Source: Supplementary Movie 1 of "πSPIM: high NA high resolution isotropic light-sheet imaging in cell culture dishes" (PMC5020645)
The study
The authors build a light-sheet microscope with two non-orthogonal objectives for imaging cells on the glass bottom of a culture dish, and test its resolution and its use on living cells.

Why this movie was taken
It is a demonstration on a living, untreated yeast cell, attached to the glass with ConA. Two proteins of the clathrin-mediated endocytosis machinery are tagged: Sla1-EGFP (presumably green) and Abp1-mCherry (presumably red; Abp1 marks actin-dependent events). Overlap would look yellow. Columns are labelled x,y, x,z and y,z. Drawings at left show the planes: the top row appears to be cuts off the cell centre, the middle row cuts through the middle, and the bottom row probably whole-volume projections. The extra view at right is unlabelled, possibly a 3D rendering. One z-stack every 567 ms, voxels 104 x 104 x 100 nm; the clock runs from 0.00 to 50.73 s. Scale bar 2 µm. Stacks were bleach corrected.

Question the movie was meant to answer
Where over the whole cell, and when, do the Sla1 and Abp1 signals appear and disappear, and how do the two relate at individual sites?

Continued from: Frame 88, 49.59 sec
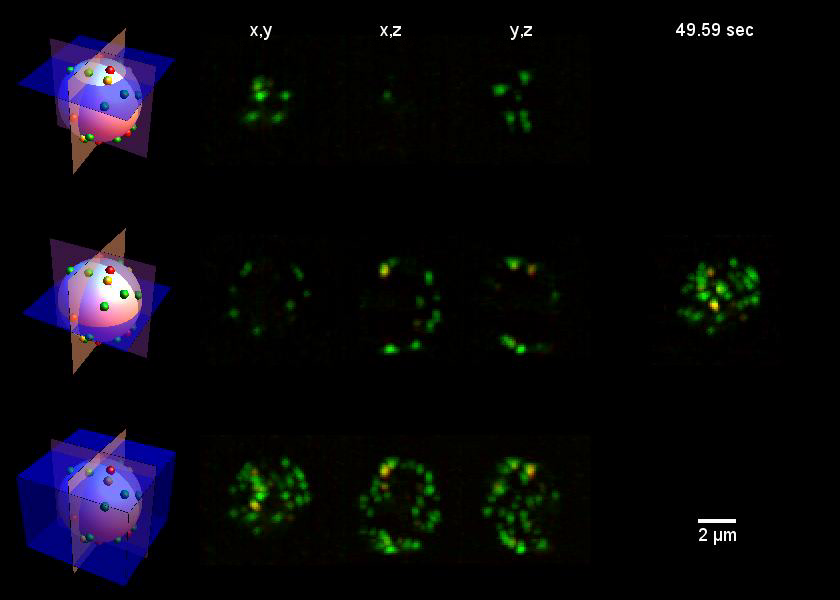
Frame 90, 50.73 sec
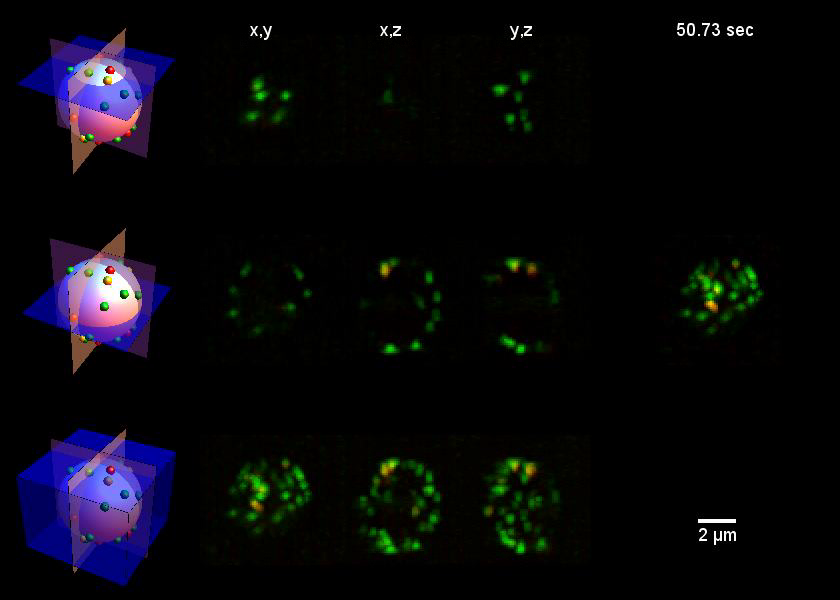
The same handover is still running when the recording ends. The x,z coat that became double-labelled near 49 s stays in place but tips toward Abp1 by 50.73 s, and the whole-cell view agrees, so Sla1 is probably starting to leave as actin builds. Near the top of the middle y,z section, an Abp1-rich site and its more Sla1-rich neighbour both hold position, at different stages. Elsewhere an Abp1 signal rises over the last two stacks, at matching positions in all three projections, where Sla1 was already present. It is probably another coat starting its actin phase, but the recording ends before this can be confirmed.

Inside the opposite x,z rim, a faint Abp1-rich spot shifts by about half a micrometre and leaves that section, possibly a vesicle drifting with residual actin.

Most coats remain Sla1-only and anchored. Over 50 s, sites have fired across the cortex without an obvious wave, usually gaining Abp1 before losing Sla1; scission itself was never resolved.

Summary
Clathrin-mediated endocytosis in this yeast cell runs at many small cortical sites, each on its own schedule. From other work, Sla1 coats gather cargo and help restrain Las17 [PMC12081870]; Arp2/3 actin, marked by Abp1, then pulls the membrane inward. At 0 s, Sla1-only, double-labelled and Abp1-rich patches already coexist around the cortex, without an obvious bud or polarised cluster. Anchored Sla1 coats then gain Abp1 one by one, for example near 4.6, 6.8, 15, 26.2, 42.75 and 49 s. Actin phases followed from start to end last about 6-11 s, and several sites become Abp1-rich before fading, as expected if the coat leaves before the actin disassembles. Some Abp1-bearing patches also leave their sites, most clearly at 7-10 s (about 2.3 µm), 21-22 s (about 1 µm) and 26-29 s (about 1.2 µm), and are probably released vesicles carrying residual actin. New Sla1 patches strengthen from about 43 s, probably renewing the waiting pool. At 50.73 s most patches are Sla1-only, while a few sites are still handing over.

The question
The movie answers this partly. Both proteins appear and disappear throughout the cortex, asynchronously and without an obvious wave; the whole-volume views at 0, 8.55, 25.65, 39.90 and 50.73 s show this spread. At the best-followed sites, Sla1 comes first, Abp1 joins while Sla1 remains, and Sla1 usually falls before Abp1. The top-rim y,z site (20-29 s) and the off-centre y,z sites (34-46 s) show this best. At one off-centre site and one middle x,y rim site, the two signals fall almost together. Full Sla1 lifetimes were not measured, but some are bounded: one coat carried Sla1 from the first stack and gained Abp1 only near 15 s, and another waited more than 20 s, from about 23 s to about 46 s. This fits the roughly 36 s reported elsewhere [PMC4775215]. Crowding and patches leaving sections prevent complete tracking of many sites, Abp1 arriving by movement can imitate assembly (0-2 s), and scission was not resolved.

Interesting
Close neighbours often behave differently: one recruits actin while the next, about half a micrometre away, stays Sla1-only (16-21 s and 30-38 s). This suggests a trigger within each site, perhaps cargo load or Las17 release. I am moderately confident. Tracking every site and comparing firing times with randomised neighbours would test it, as would labelling cargo and Las17.

Departing Abp1 patches travel along the cortex as well as inward, by 1-2 µm in 2-3 s (7-10, 21-22 and 26-29 s), ending about 0.4-0.6 µm deeper. In other work, internalised vesicles move along actin cables [PMC4775215, PMC8628263]; being pushed by their own actin is an alternative. The movement itself is fairly secure, since all three whole-volume views agree, but the cause is not. Labelled cables, formin mutants and a vesicle marker would help.

Abp1 declines over the recording while Sla1 holds. Total Abp1 signal in patches falls to about 30% of its early level, the number of clear Abp1 patches roughly halves, and the brightest ones dim by about 30%; Sla1 changes by about a tenth. The fall is secure, its cause is not. Diffuse Abp1 also falls by about 30%, so incomplete bleach correction probably contributes, but fewer actin initiations, perhaps from light stress, could add to it. The paper's seven-minute recording of another cell loses Abp1 signal far more slowly, though its imaging differs. Counting initiations per minute in many cells, at different light doses and with the fluorophores swapped, would separate these.

